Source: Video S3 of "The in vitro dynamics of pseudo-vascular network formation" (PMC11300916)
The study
The authors combine time-lapse microscopy, open-source image analysis and statistical modelling to follow how different cancer cell lines arrange themselves in culture on a layer of basement membrane extract. The assay is adapted from one used for endothelial cells and is used to study vasculogenic mimicry.

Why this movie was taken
It is the example recording for 4T1, a mouse mammary carcinoma line; the other lines have matching videos. In this assay, 60,000 cells in 300 µl EBM-2 medium are seeded per well of a 24-well plate coated with the extract, whose surface curves into a meniscus at the well edge. The caption names no drug treatment. Imaging is label-free phase contrast in an Incucyte S3 at 4x, so there are no fluorescent markers. It is a single panel; wells were imaged in four quadrants. Images were taken every 1 h; the printed clock runs from 0 h to 2 d 21 h (69 h). The field is 4.34 x 3.25 mm; scale bar 1 mm.

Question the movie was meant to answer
How does the spatial arrangement of 4T1 cells on the extract change over time, if at all, and when?

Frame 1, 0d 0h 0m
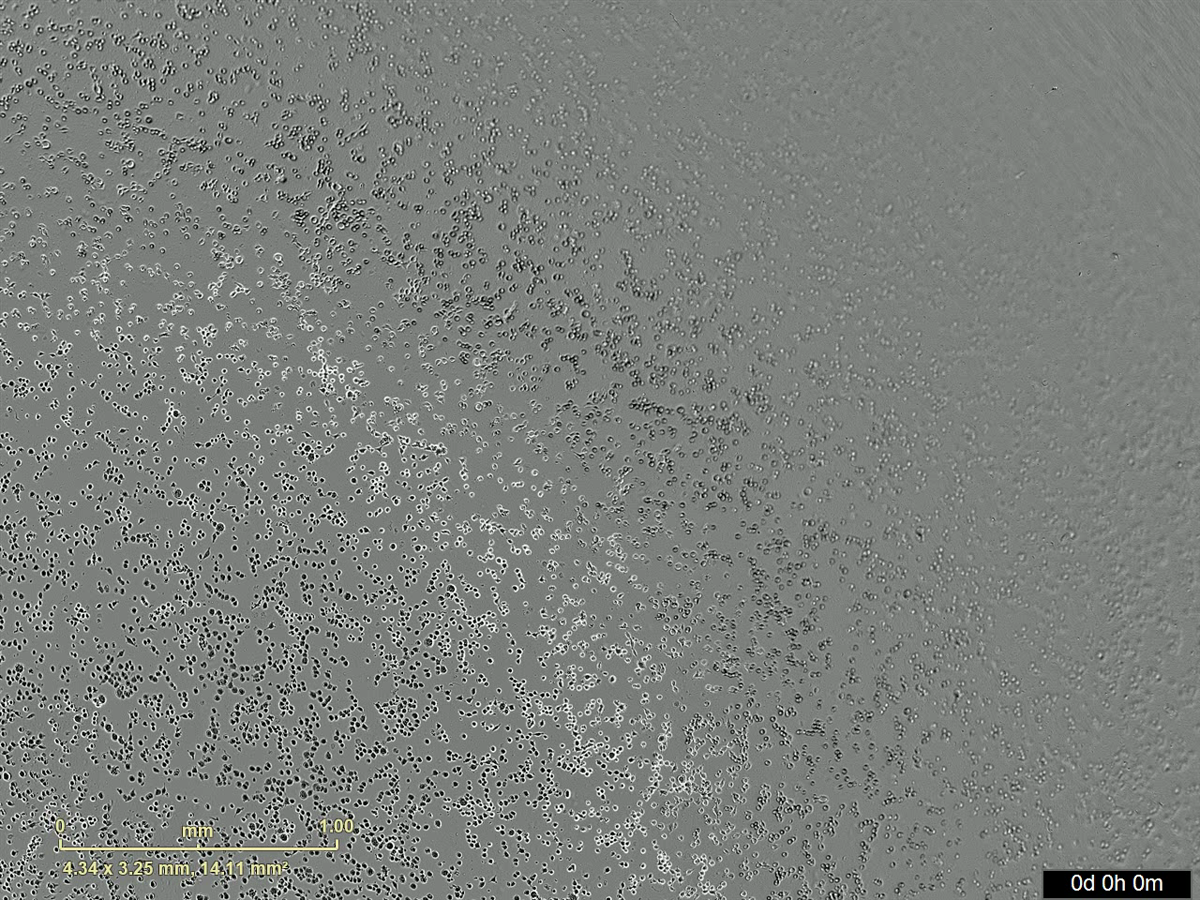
These 4T1 mouse mammary carcinoma cells have just settled on basement membrane extract, a soft gel rich in laminin and collagen IV. Cells normally grip such a gel through integrins and pull on it with actomyosin, while cadherins hold neighbours together; 4T1 is known to keep E-cadherin despite being highly metastatic. The balance between these forces decides the pattern. Endothelial cells on this kind of matrix elongate, pull the gel into tension lines and join into cords around empty spaces within hours, whereas strongly cohesive epithelial cells often round up into islands or clumps. The experiment asks which course 4T1 takes, and when; a cord network would resemble vasculogenic mimicry, though shape alone cannot show a working vessel.

At the start, the cells have no large-scale organisation. Most are round and separate, with little spreading, as expected of cells freshly detached and seeded. Many already touch in pairs, small groups and short chains, which probably reflect chance contact or incomplete dissociation at this density, and a few look angular or slightly drawn out, suggesting that attachment has begun. The cells' fading from dark to faint toward the well edge follows the curved meniscus and focus, so it does not indicate different cell states.

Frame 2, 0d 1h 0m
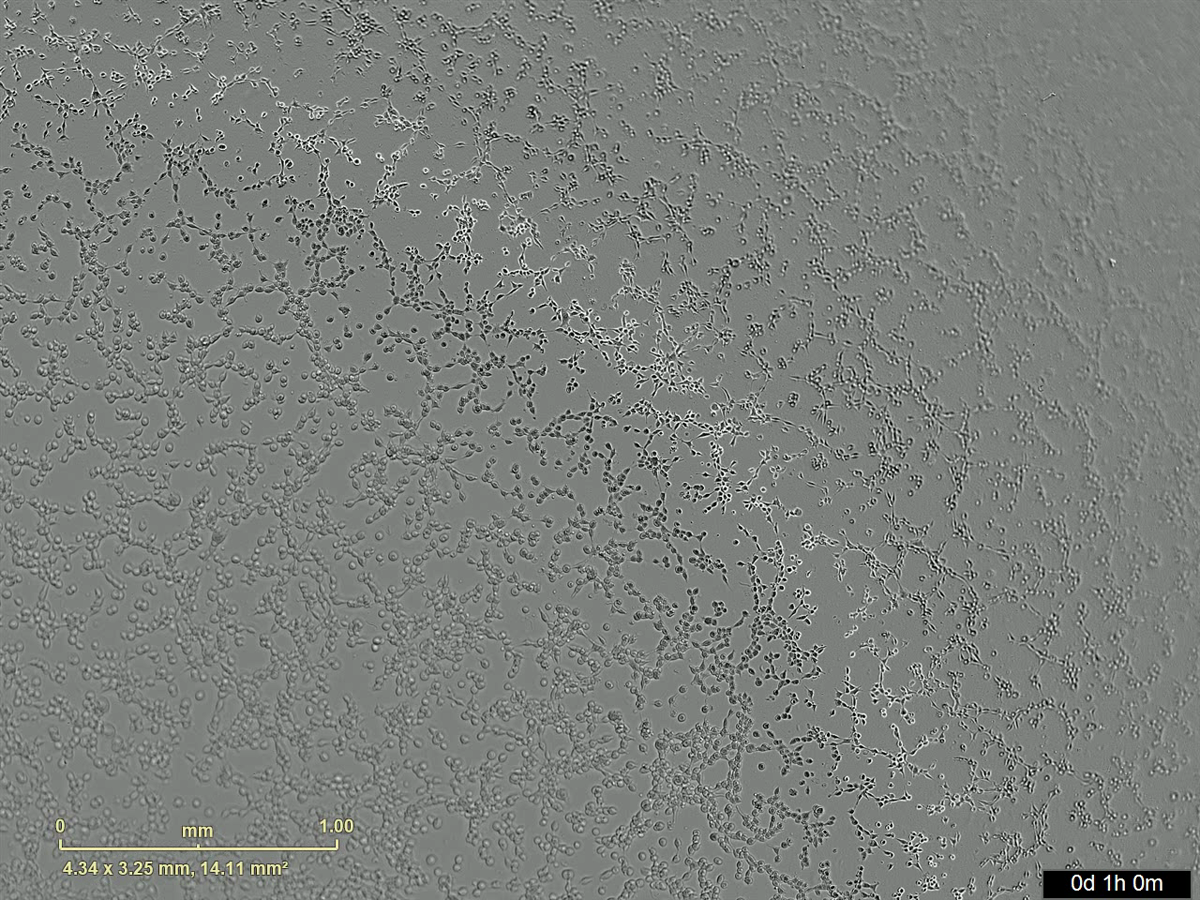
Within an hour the 4T1 cells have gripped the matrix and begun assembling into a network. Many once-round cells are now spindle-shaped or angular, with thin protrusions reaching toward neighbours, and scattered cells have given way to branching chains around cell-poor gaps roughly 100–200 µm wide. In places, elongated cells radiate from a small cluster, as if pulling toward it or migrating along shared lines.

This is too fast for division to explain, so existing cells must have been rearranged. Integrin attachment, actin-driven protrusion and actomyosin traction are the likely drivers. On soft gels, traction is known to strain and align matrix fibres, guiding neighbours together, while cadherin contacts could hold the chains; neither is visible here. So 4T1 begins on the endothelial-like course, but the strands are still beaded and broken, with many round cells left, so their stability is untested. The shifted contrast band reflects focus on the meniscus.

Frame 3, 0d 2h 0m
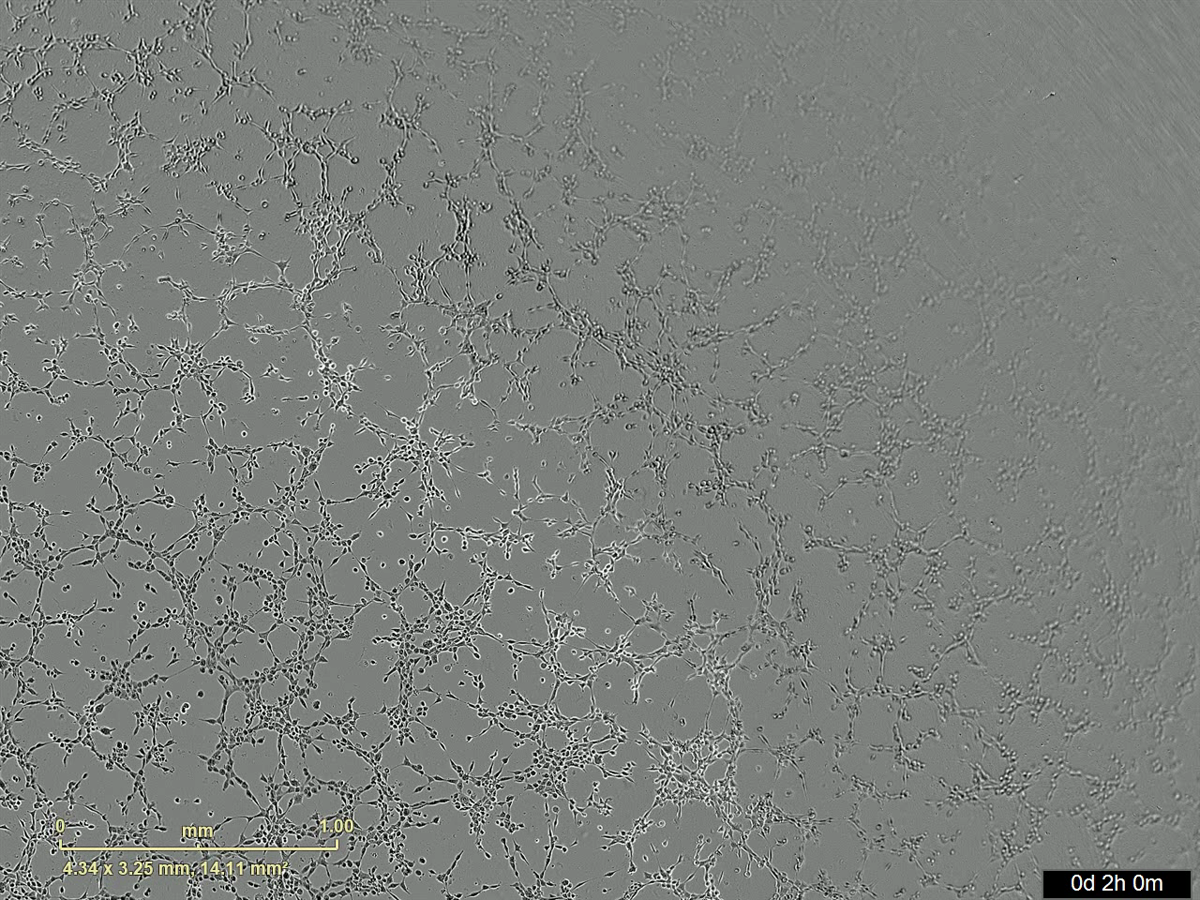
The 4T1 cells are turning their loose chains into a connected network, drawing together faster than they spread outward. Most cells are now spindle-shaped, lying end to end or side by side in cords one to several cells wide, while the gaps between them have cleared of many loose cells and begun to widen, most still 100–200 µm across and the largest nearly 300 µm long. The cluster that had radiating cells an hour ago persists as a star-shaped node, and a nearby beaded chain has become a thicker bundle of aligned cells, so early contacts seem to seed the later pattern.

Such alignment fits actomyosin traction: cells pulling on a shared gel would probably reinforce the lines between nodes and draw in neighbours, although directed migration could look the same at hourly sampling. In endothelial cells on Matrigel, network formation goes along with cells pulling matrix together by actomyosin force (PMC6327038). Focus has shifted, but elongation is also clear where cells were already sharp. Some cells remain round and isolated, and many branches end blindly, so the network is incomplete. The dense nodes could stabilise it or become centres of collapse.

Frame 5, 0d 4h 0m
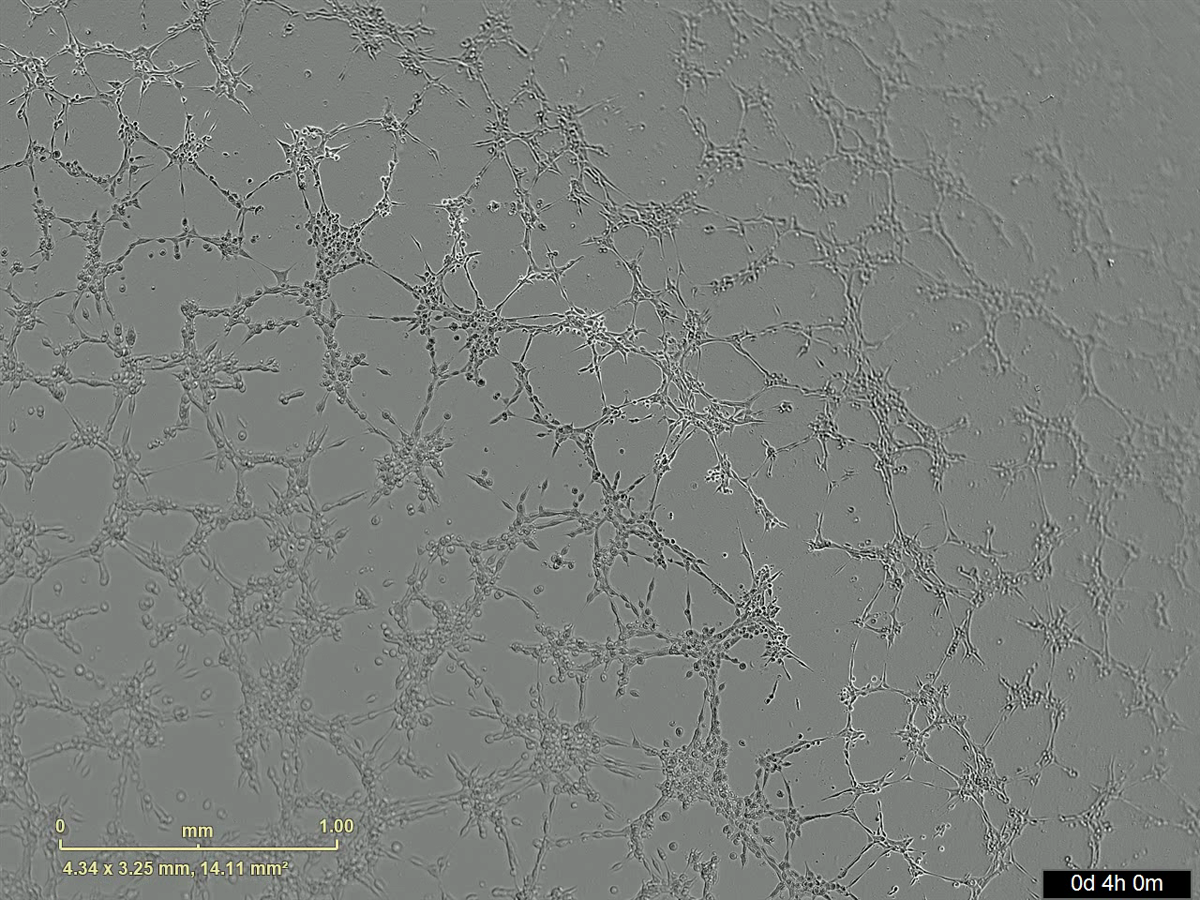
The 4T1 cells have closed their broken chains into a largely continuous network, which is now coarsening. Cords join dense nodes around polygonal spaces, the larger ones 250–400 µm long; the enclosed spaces have become fewer, by roughly half since 2 h, and far fewer cells lie alone between them. Several nodes stay almost in place while cells gather into them or align along the connecting cords, so the early clusters act as anchors. Some branches that ended blindly have been bridged, but the star-shaped node lost loose cells and tentative links on one side while keeping its cord on the other: the network strengthens some connections and drops others.

Many cords are straight and thin, some only one or two cells wide between nodes, as expected if actomyosin pulls against matrix and neighbours, though tension is not measured here. The sharper focus toward the well edge shows that cells on the meniscus have networked too; the softer, rounder look in the well interior is probably defocus. Nodes are growing denser, but opposing cords may still balance their pull.

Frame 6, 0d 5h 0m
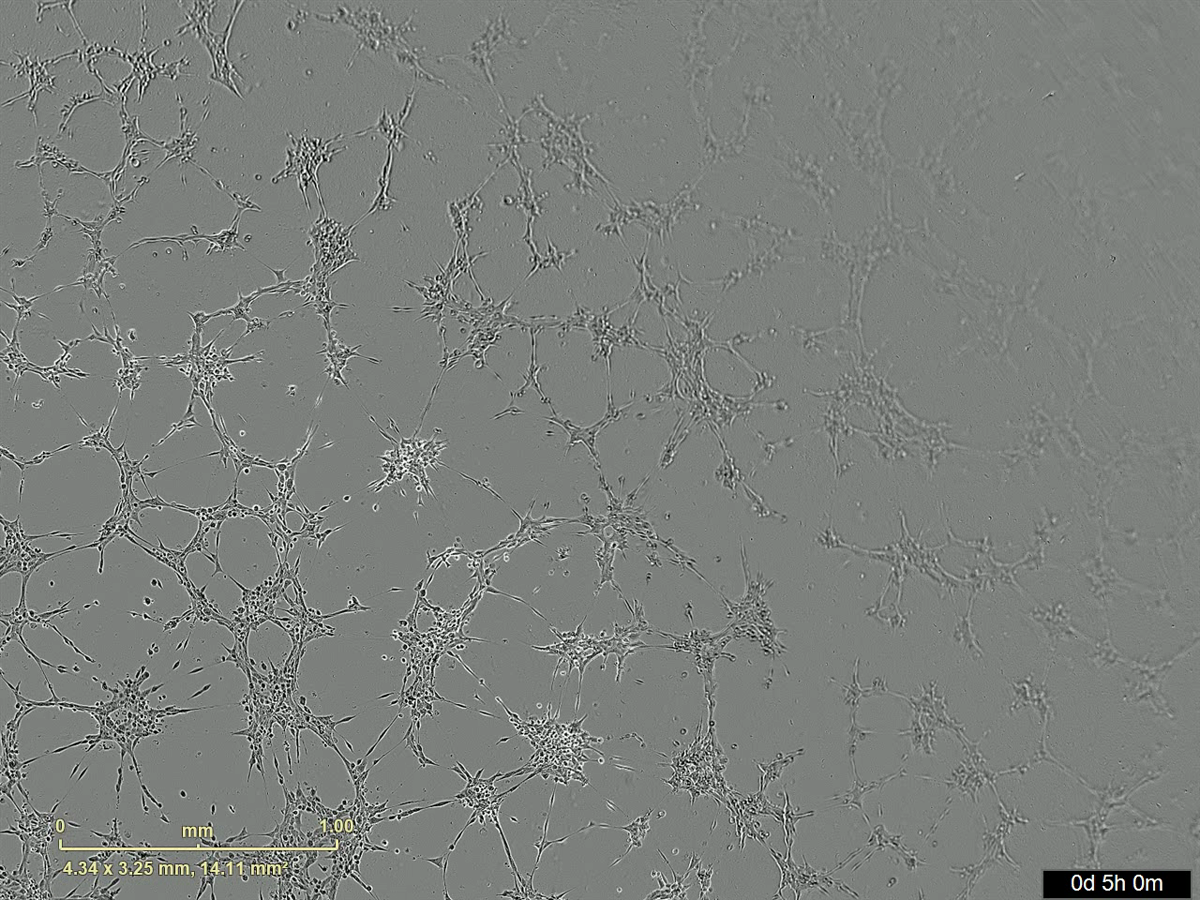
The 4T1 network is now trading connections for compaction: cells draw into the nodes, and weaker cords between them give way. The upper-left cluster of the central region has tightened and lost its thin cord to the neighbouring node, while another nearby branch that had joined the network now ends blindly. Paired parallel strands between two central nodes have drawn into a shorter, single bundle. Loss is not uniform, though: a compact, spiky node now has a thin bridge to a lower cord, where an isolated spindle cell lay an hour ago.

Nodes with more cells probably pull harder or retain arriving cells better, so thin cords are either snapped or emptied by migration; hourly frames cannot separate these. The interior, now in focus, shows spindle cells radiating from nodes, supporting the earlier view that their rounder look was defocus. The fading at the well edge is focal, not cord loss. Connected cords persist, but the balance is shifting toward aggregation.

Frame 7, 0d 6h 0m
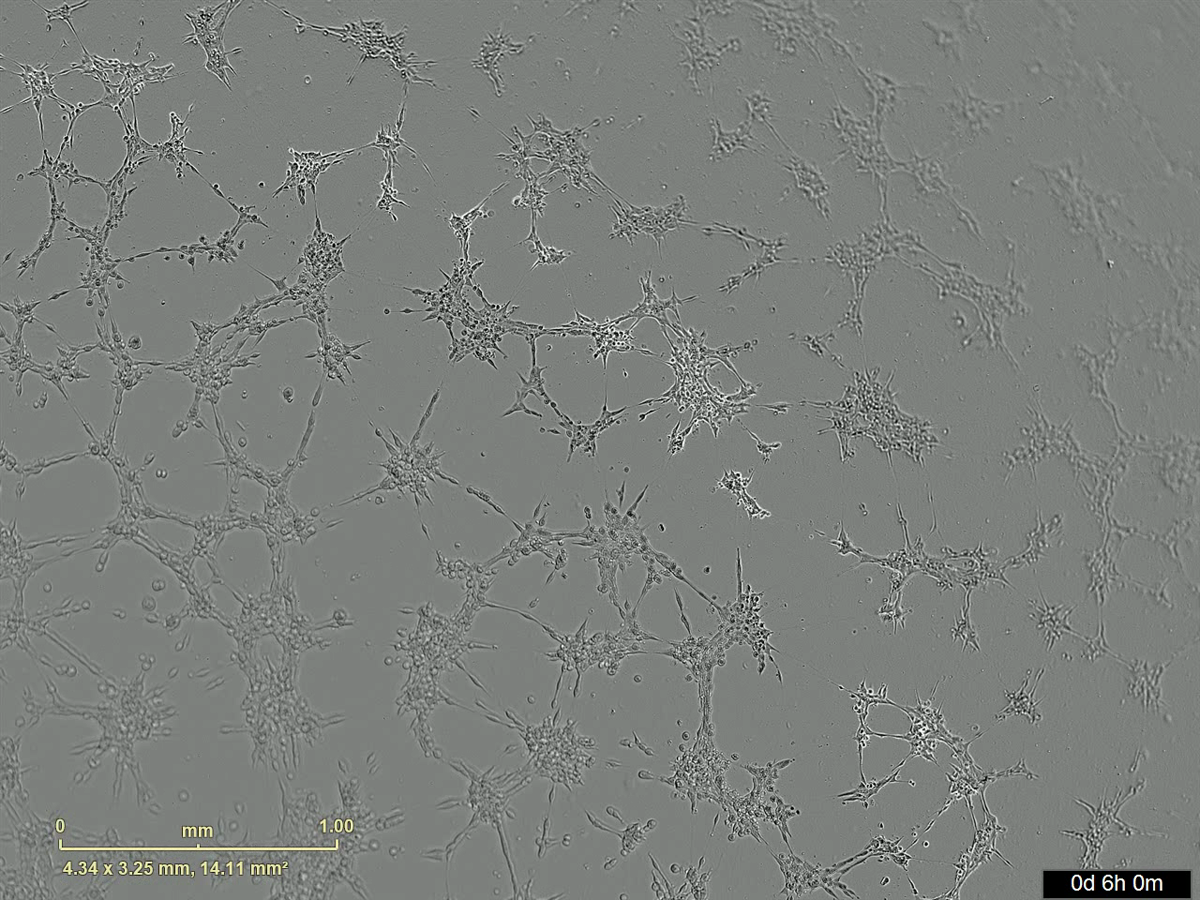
The 4T1 network is now fragmenting as its nodes compact, and it is losing cross-links faster than it replaces them. The spiky node keeps a chain reaching upward, but this now ends short of the neighbouring cluster. The large central node has lost its cord to the V-shaped junction above; outward-pointing spindle cells mark where it ran. A small ring below has opened on one side and its adjoining hole has filled with cells, while a branched chain beside the larger ring has shortened into a separate island.

Both ends of the lost central cord stayed nearly in place, suggesting firm matrix anchorage, so the connecting cells probably withdrew into nodes or lost contact under tension. Some cords persist or thicken, and one upper cluster gained a link to a neighbour, so remodelling is still two-way. Rounder cells in the lower well interior again reflect defocus, not retraction.

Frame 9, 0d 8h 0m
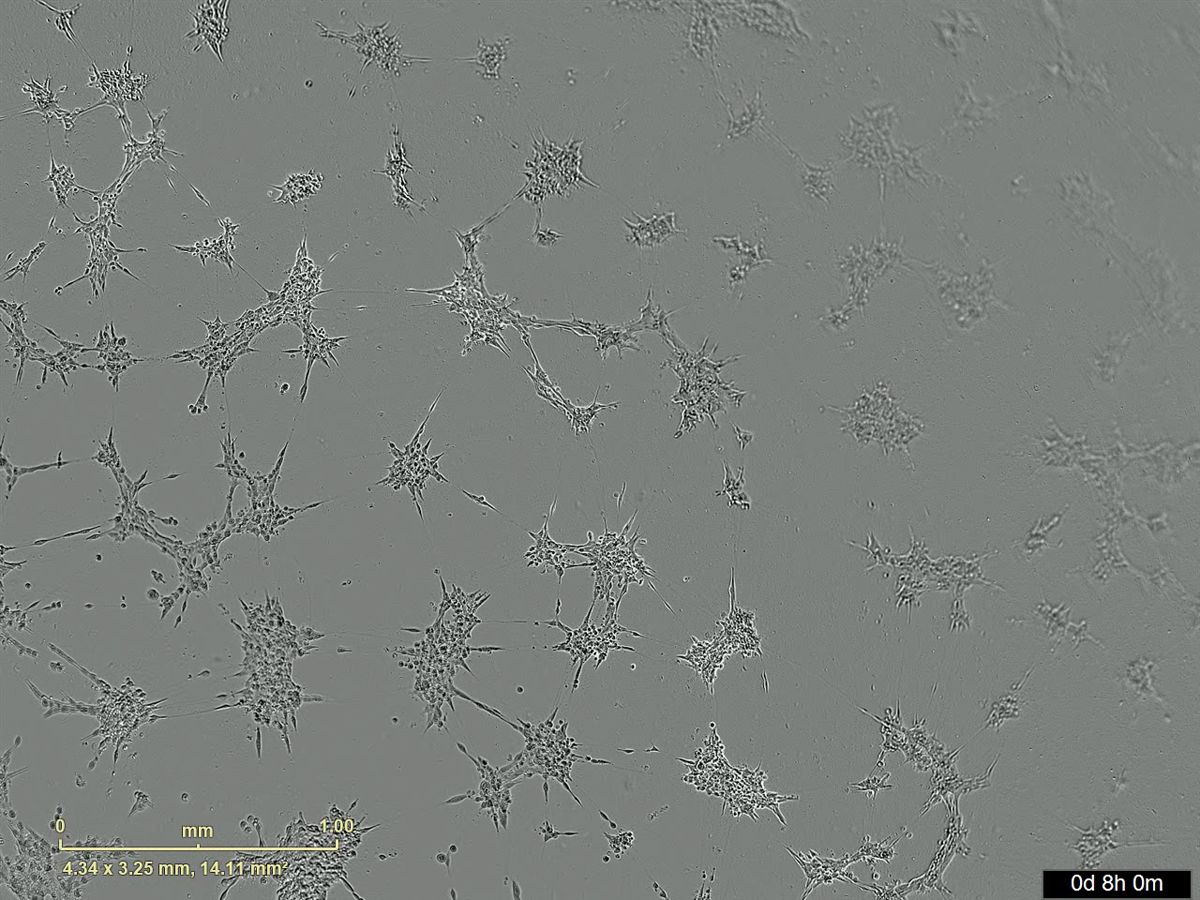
The 4T1 network is breaking into separate, compact islands, because cells withdraw into nodes and few of the lost cords are replaced. The upper central cluster had closed its internal hole by 7 h and was a dense mass by 8 h. The large upper ring kept a thin link to its dense neighbour at 7 h, then lost it, and its loose strand gathered into a tighter bundle. The long vertical cord in the lower centre held until 7 h, then parted, with its cells now gathered into an island at either end. The spiky node lost its chain by stages, leaving one stretched spindle cell in the gap.

Cells emptying toward both ends fits traction outcompeting cord cohesion. Hair-thin lines still span some gaps. They may be strained matrix or drawn-out cell processes, which phase contrast cannot distinguish; in other cultures, 4T1 cells that pull apart stay joined by E-cadherin-anchored membrane tethers 20 to more than 100 µm long (PMC5862898). Outward-pointing spindle cells fringe most islands, so they probably still grip the gel. Some cords survive, notably in the centre; fading toward the well edge is focal.

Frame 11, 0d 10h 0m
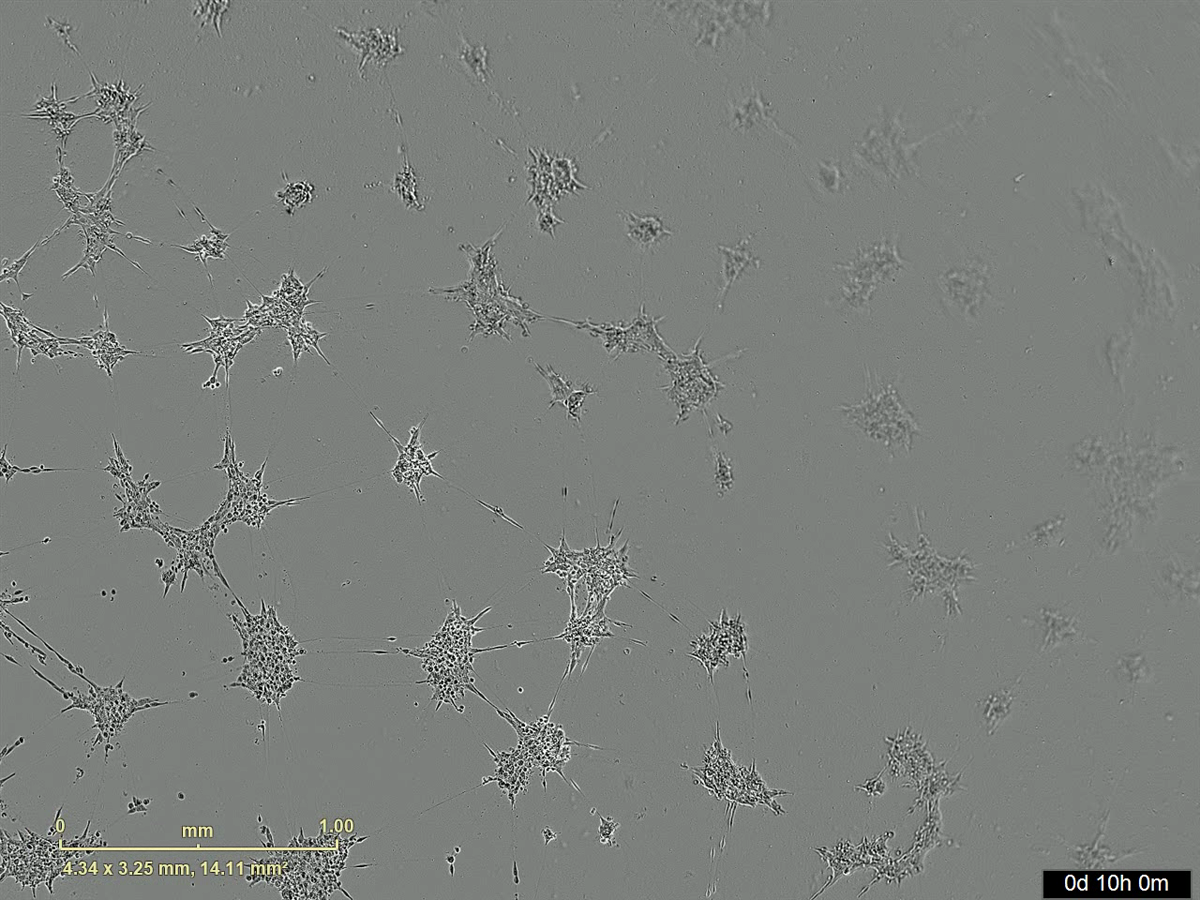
The 4T1 cells are now doing two things: the islands compact and round up, while single stretched cells keep bridging some of the gaps. The two large islands of the lower interior have drawn in their ragged outlines, and two neighbouring clusters below have merged. The central network is still losing links: its lower side strand and its upper arm both held at 9 h, but by 10 h each had parted and the strand had become a separate island.

Loss is not one-way. A thin cord now joins the V-shaped cluster to the large island below it, and the lone spindle cell between the star-shaped island and the central ring has aligned and stretched along a fine line between them. Such lines run for hundreds of micrometres with cells strung along them. That is longer than the tethers usually described for 4T1 and favours strained matrix serving as tracks, though long cell processes remain possible. These bridges are far thinner than the early cords, so cohesion and contractility within islands probably still dominate.

